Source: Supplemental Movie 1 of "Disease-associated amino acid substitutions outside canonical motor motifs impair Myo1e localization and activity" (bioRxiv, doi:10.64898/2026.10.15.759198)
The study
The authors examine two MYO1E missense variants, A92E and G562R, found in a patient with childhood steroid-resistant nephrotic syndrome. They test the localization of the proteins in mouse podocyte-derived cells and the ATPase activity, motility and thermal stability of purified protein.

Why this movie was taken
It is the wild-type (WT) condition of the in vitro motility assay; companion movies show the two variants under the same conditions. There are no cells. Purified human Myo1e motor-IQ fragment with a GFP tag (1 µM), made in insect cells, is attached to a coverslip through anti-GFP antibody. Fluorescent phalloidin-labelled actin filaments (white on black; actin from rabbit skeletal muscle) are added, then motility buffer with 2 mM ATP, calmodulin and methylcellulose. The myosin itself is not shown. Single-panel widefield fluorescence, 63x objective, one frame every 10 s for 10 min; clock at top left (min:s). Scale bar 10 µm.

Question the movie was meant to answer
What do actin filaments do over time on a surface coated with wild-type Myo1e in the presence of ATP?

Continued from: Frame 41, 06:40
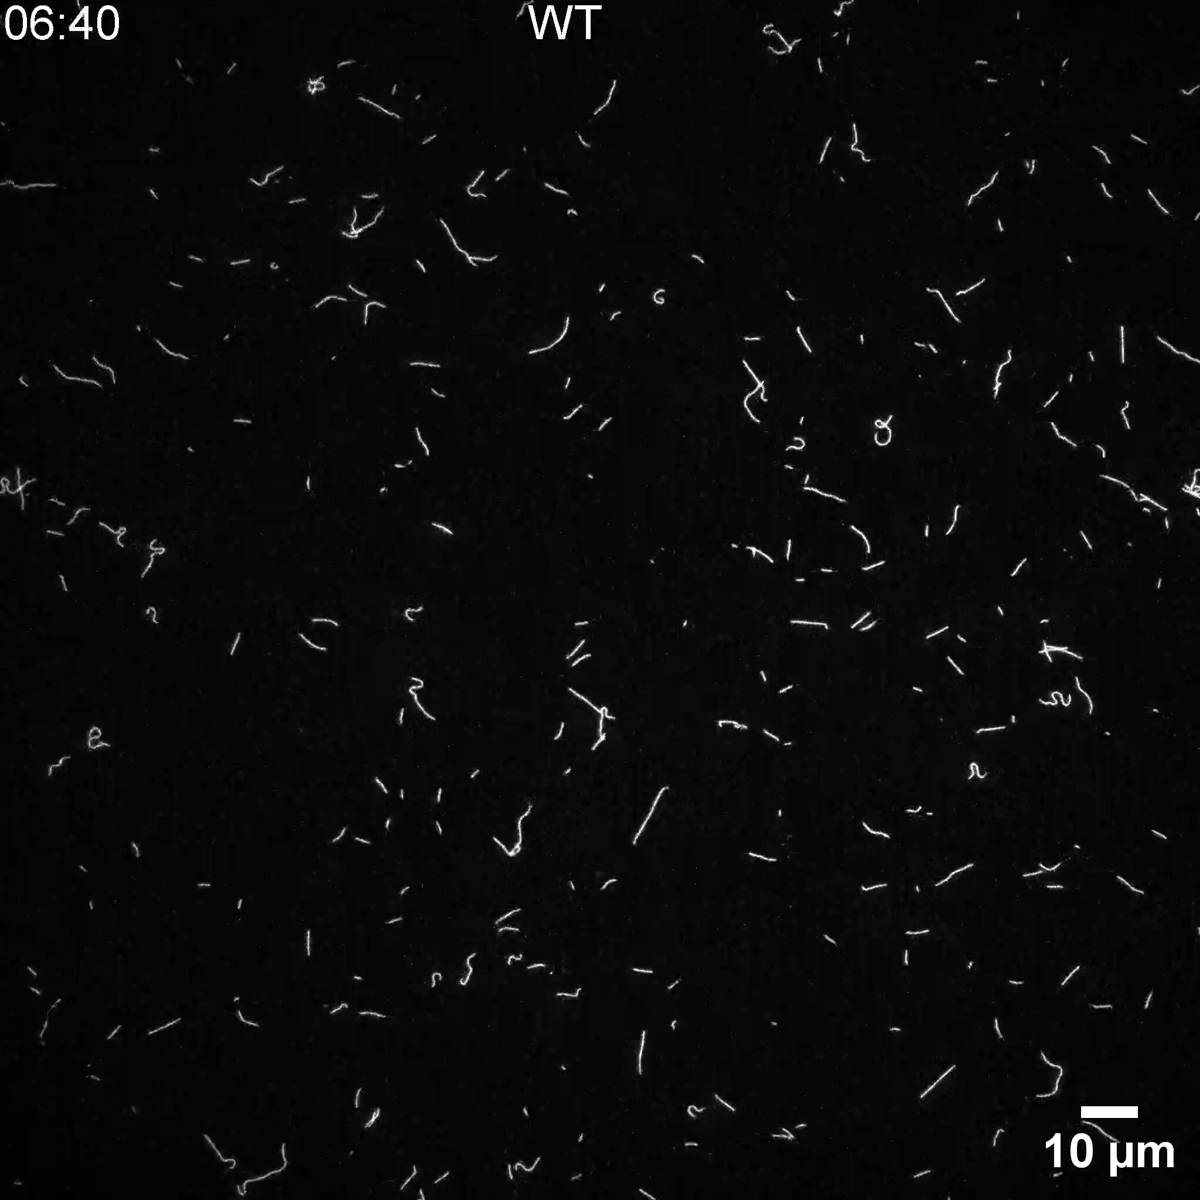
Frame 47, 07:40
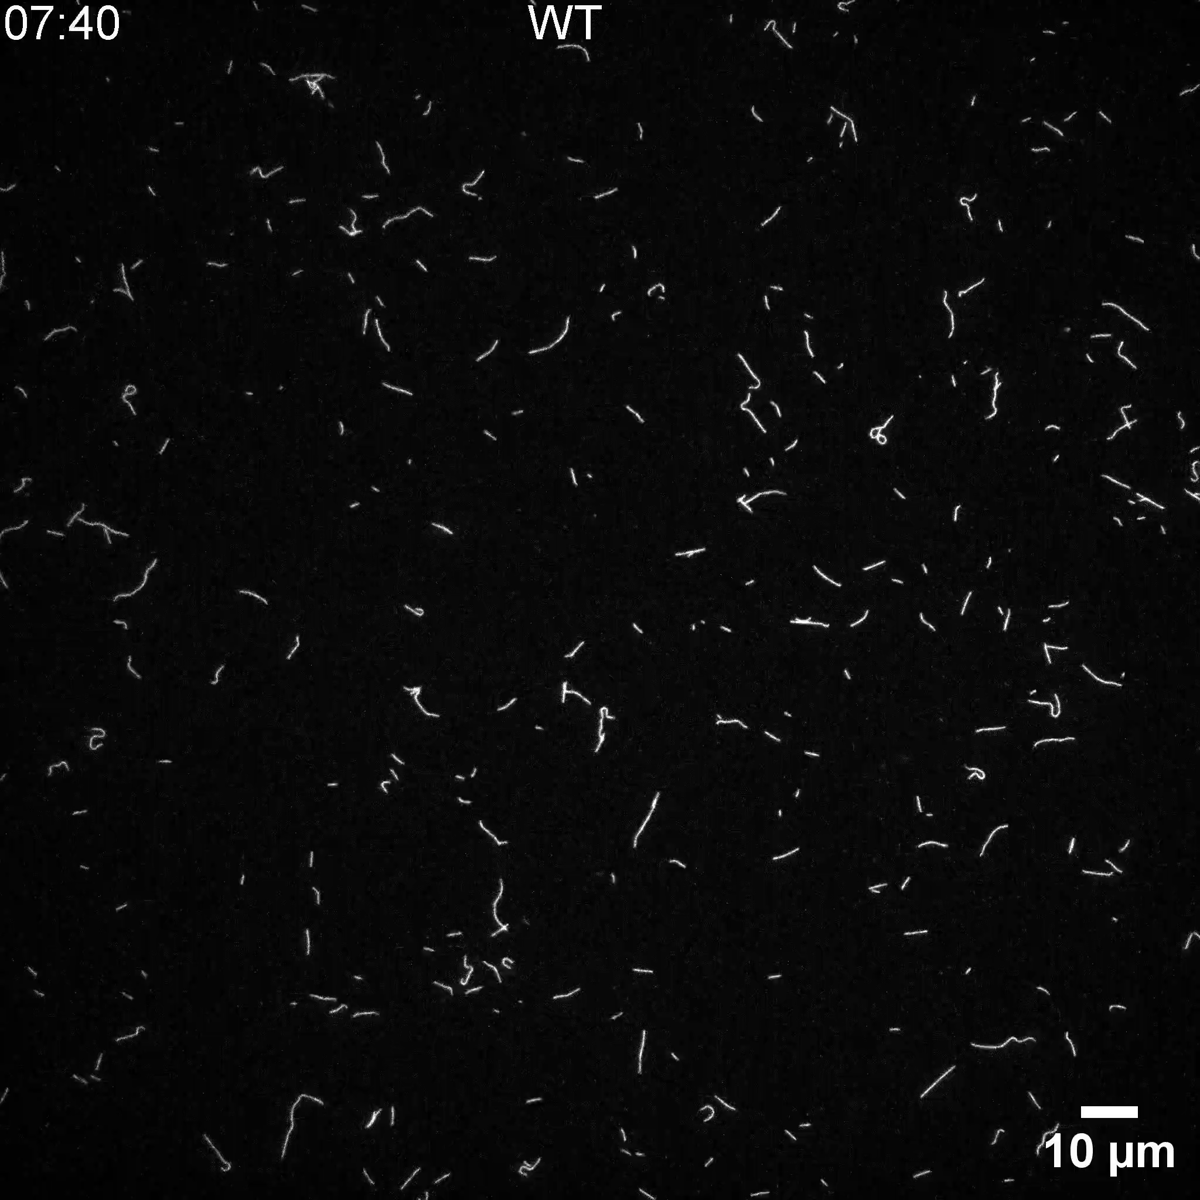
Wild-type Myo1e still glides actin at about 0.2 µm/s. In the lower center, the long arm of a bent filament slides free and moves about 13 µm down in 60 s, with no sign of ATP shortage.

Held filaments can act as deflectors rather than walls. Right of center, a curved filament meets a short straight one that never moves, bends sharply, slides across its end and leaves leftward. The motors keep driving the rear, so the new course is probably set by whichever heads catch the deflected tip. The exchange crossing on the right side likewise releases another filament, while a V-shaped remnant stays put.

At far left, the figure-eight reopens into an S and the coil above it pays out into a wavy filament, so even closed figures can be reversible. The central knot persists, but by 07:40 its diagonal arm no longer reaches it; breakage or slippage could explain this. Several isolated filaments remain fixed, consistent with local anchoring.

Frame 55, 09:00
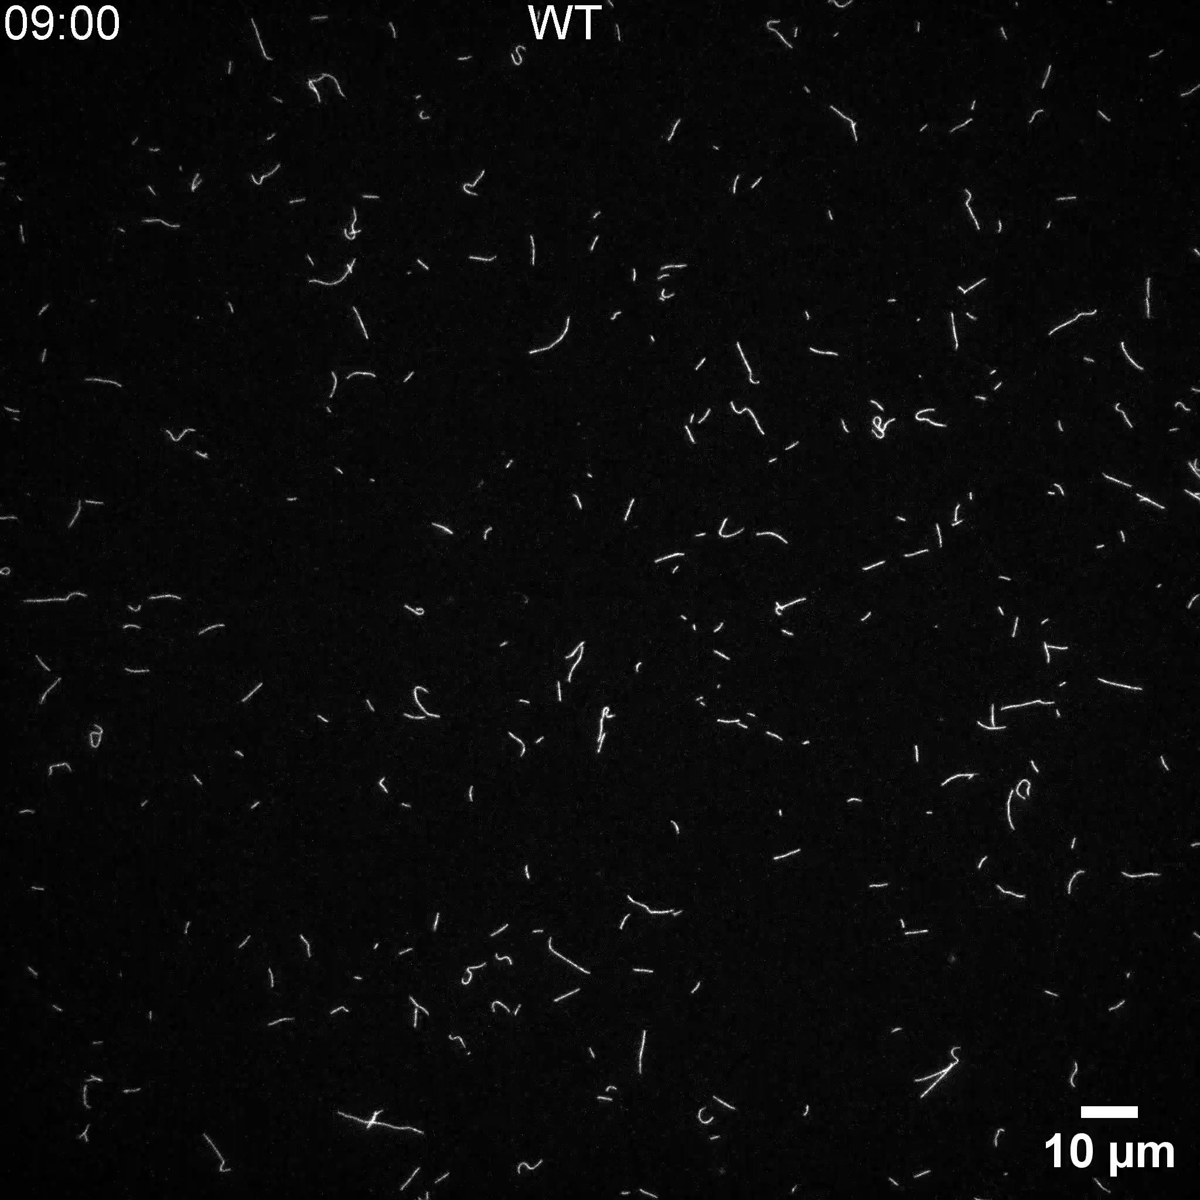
Wild-type Myo1e motors are still cycling strongly at nine minutes wherever actin is free. In the lower center, a filament glides down about 15 µm in 80 s, and at lower left a bent one straightens while travelling about 14 µm across a short piece that stays put, both just under 0.2 µm/s.

Yet capture continues, and roughly two fifths of the actin length stays put for a minute. In the lower right, a wavy filament meets a fixed straight one, runs along it by 08:20, then diverges and stops: its front makes no further advance from 08:50, while its rear keeps coming and is thrown into an S. The front probably met a durable anchor, such as an inactive head, while active motors behind it kept pushing.

Opposite polarities now meet head-on. At right, one filament comes down and another goes up; they slide alongside each other, then one curls into a loop, probably because its front caught during the encounter.

Just above that meeting, a hooked filament straightens by 08:10 and then hardly moves, probably pulled taut by motors ahead of a held rear. The small coil nearby stays closed until 08:30, then pays out into a gently curved filament, whereas the central knot still persists.

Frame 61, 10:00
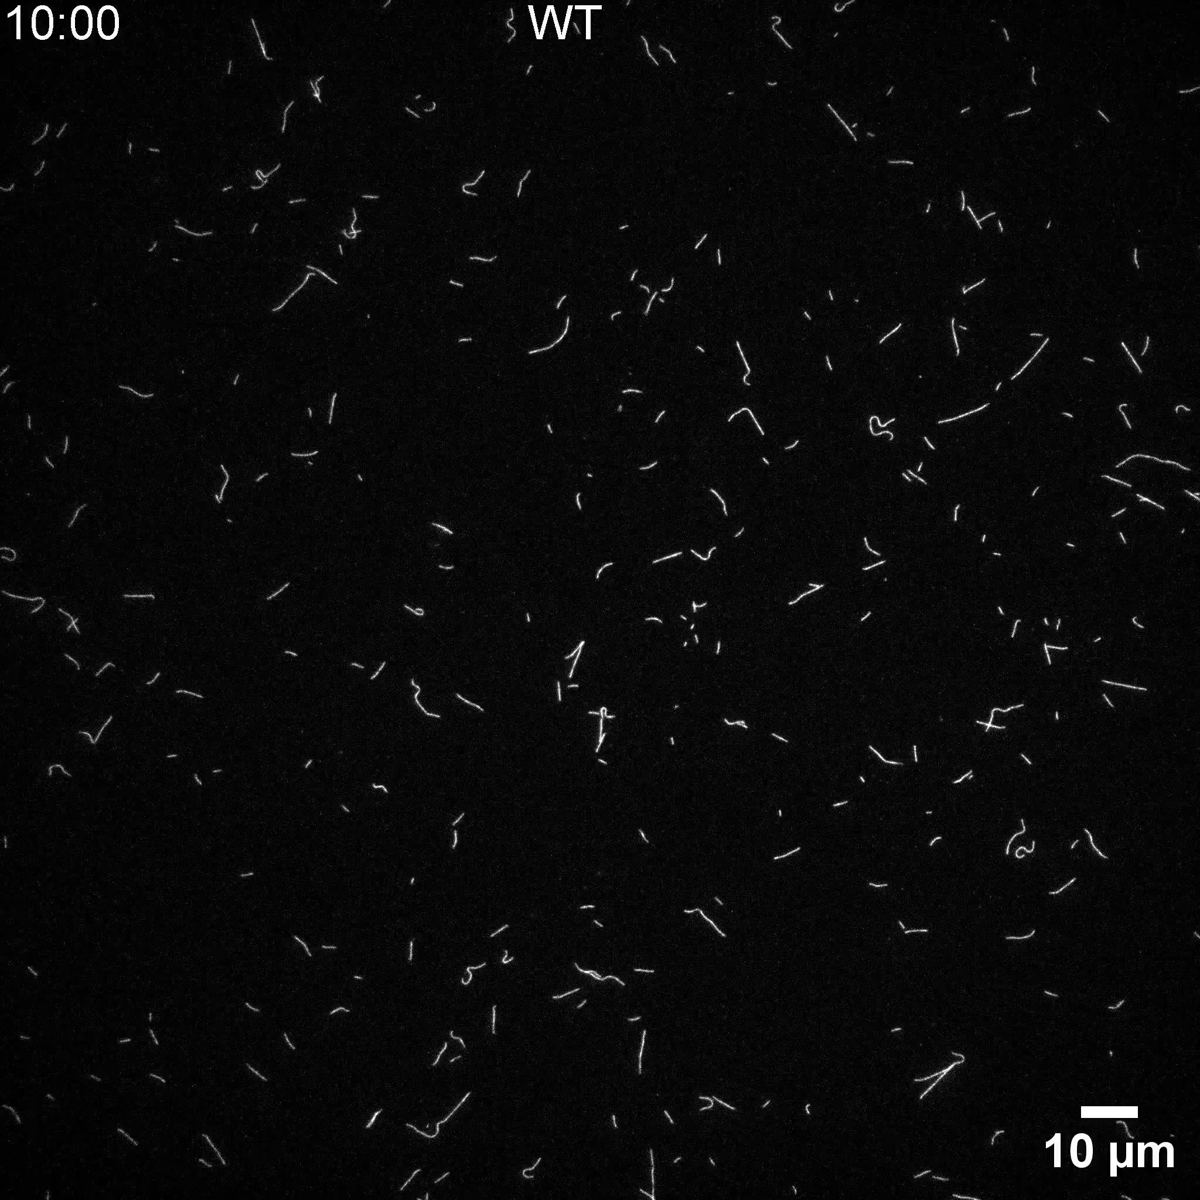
Wild-type Myo1e finishes ten minutes still gliding free actin at its early pace. At lower left, the long filament clears the stationary short piece, turns upward and advances about 11 µm in 60 s, nearly 0.2 µm/s, and free filaments overall remain near 0.22 µm/s.

Beside a short held filament at right, just above the head-on meeting, the motors produce two outcomes. One short filament slides across it by 09:20 and is free by 09:30, whereas a longer one reaches it and becomes bent. Contact alone therefore need not stall actin; angle and local motor grip probably decide. The head-on loop nearby opens by 09:20 and its filament moves downward, but a compact coil forms there again by 10:00. In the lower right, the captured filament has not released its front, and only its rear keeps flexing.

The clearest change across the movie is how much actin is held. Over this last minute about 43% of the actin length stays put, against 17% in the first, including the central knot and many isolated filaments. Moving filaments have not slowed, so this is not general run-down or ATP exhaustion; durable local attachment, perhaps to inactive heads or bare surface, probably accumulates captured actin. These ensemble movements do not reveal each head's force or attachment time.

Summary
Surface-anchored wild-type Myo1e heads hydrolyze ATP and work together to slide actin filaments lengthwise. Each filament's polarity probably sets its direction, so neighbours travel in opposite directions. Freely moving filaments cover about 0.23 µm/s (middle half roughly 0.19–0.25), and this hardly changes through 10:00.

The motors keep pushing when part of a filament is held. Actin then buckles, coils or folds, as in the figure-eight at 00:40 and the coil formed by 02:40. Many bends reverse: coils pay out at 01:20 and 03:00, and a far-left figure-eight reopens by 07:40. Some filaments separate at bends (01:10, 01:40, 02:00, 04:20), probably broken by motor strain, although other separations are simply crossed filaments parting.

What does change is the share of actin that is held. About 17% of the filament length stays put during the first minute and about 43% during the last, while neighbours glide past at full speed. Gradual capture by durable local anchors, perhaps inactive heads, explains this better than loss of ATP or general motor failure.

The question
On wild-type Myo1e with ATP, most actin filaments glide along their own axes at first, in many directions, at about 0.23 µm/s. They also turn, buckle, tangle, release and sometimes break. Gliding lasts the full ten minutes without slowing, but fewer filaments take part, and over two fifths of the actin length is stationary by the end.

The movie answers this clearly for behaviour. Lengthwise sliding from 00:00 to 00:20, opposed travel from 05:50 to 06:40, and long paths from 07:40 to 10:00 show it best. Speed is measured over 10 s steps in one field, so it slightly underestimates curved paths. In the companion movies, most actin is already still in the first minute: about three quarters of the length on A92E and nearly all on G562R. Sustained gliding is therefore a wild-type property here, but ATP dependence still needs a no-ATP control.

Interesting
1. Motors probably fragment actin. Separate pieces rise from about 170 to 270 between 00:00 and 10:00 while total filament length stays within about 3%, which argues against landing or departure. Light damage alone is unlikely, since pieces rise only about 20% on A92E and about 10% on G562R, where little moves, assuming the stated identical imaging. Motor-driven fragmentation is known in muscle-myosin assays (PMC7948409). Fairly sure. Measure length distributions with and without ATP, and at different light doses.

2. Short curls open and close repeatedly at nearly fixed sites: at far left (a curl or S from 01:40 to 10:00) and right of center (a coil near one spot from 00:00 to 10:00). A pinned segment pushed by motors could cycle between buckling and release. Moderately sure, since filament identity is uncertain across minutes. Image faster, vary motor density and add deliberate anchors.

3. Longer filaments seem more easily captured. Among pieces of 3–6 µm, the stationary share rises from about 30% in the first minutes to about 50% after 06:40, while pieces of 1–3 µm stay near one third. A long filament samples more surface and may meet a sparse anchor sooner; one stops for good at 08:50. Nonfunctional heads are known obstacles in such assays (PMC6494787), so an unstable variant might look immobile partly through dead heads. This is speculative. Remove dead heads by actin co-sedimentation with ATP, or mask them with unlabelled actin, then compare held fractions.

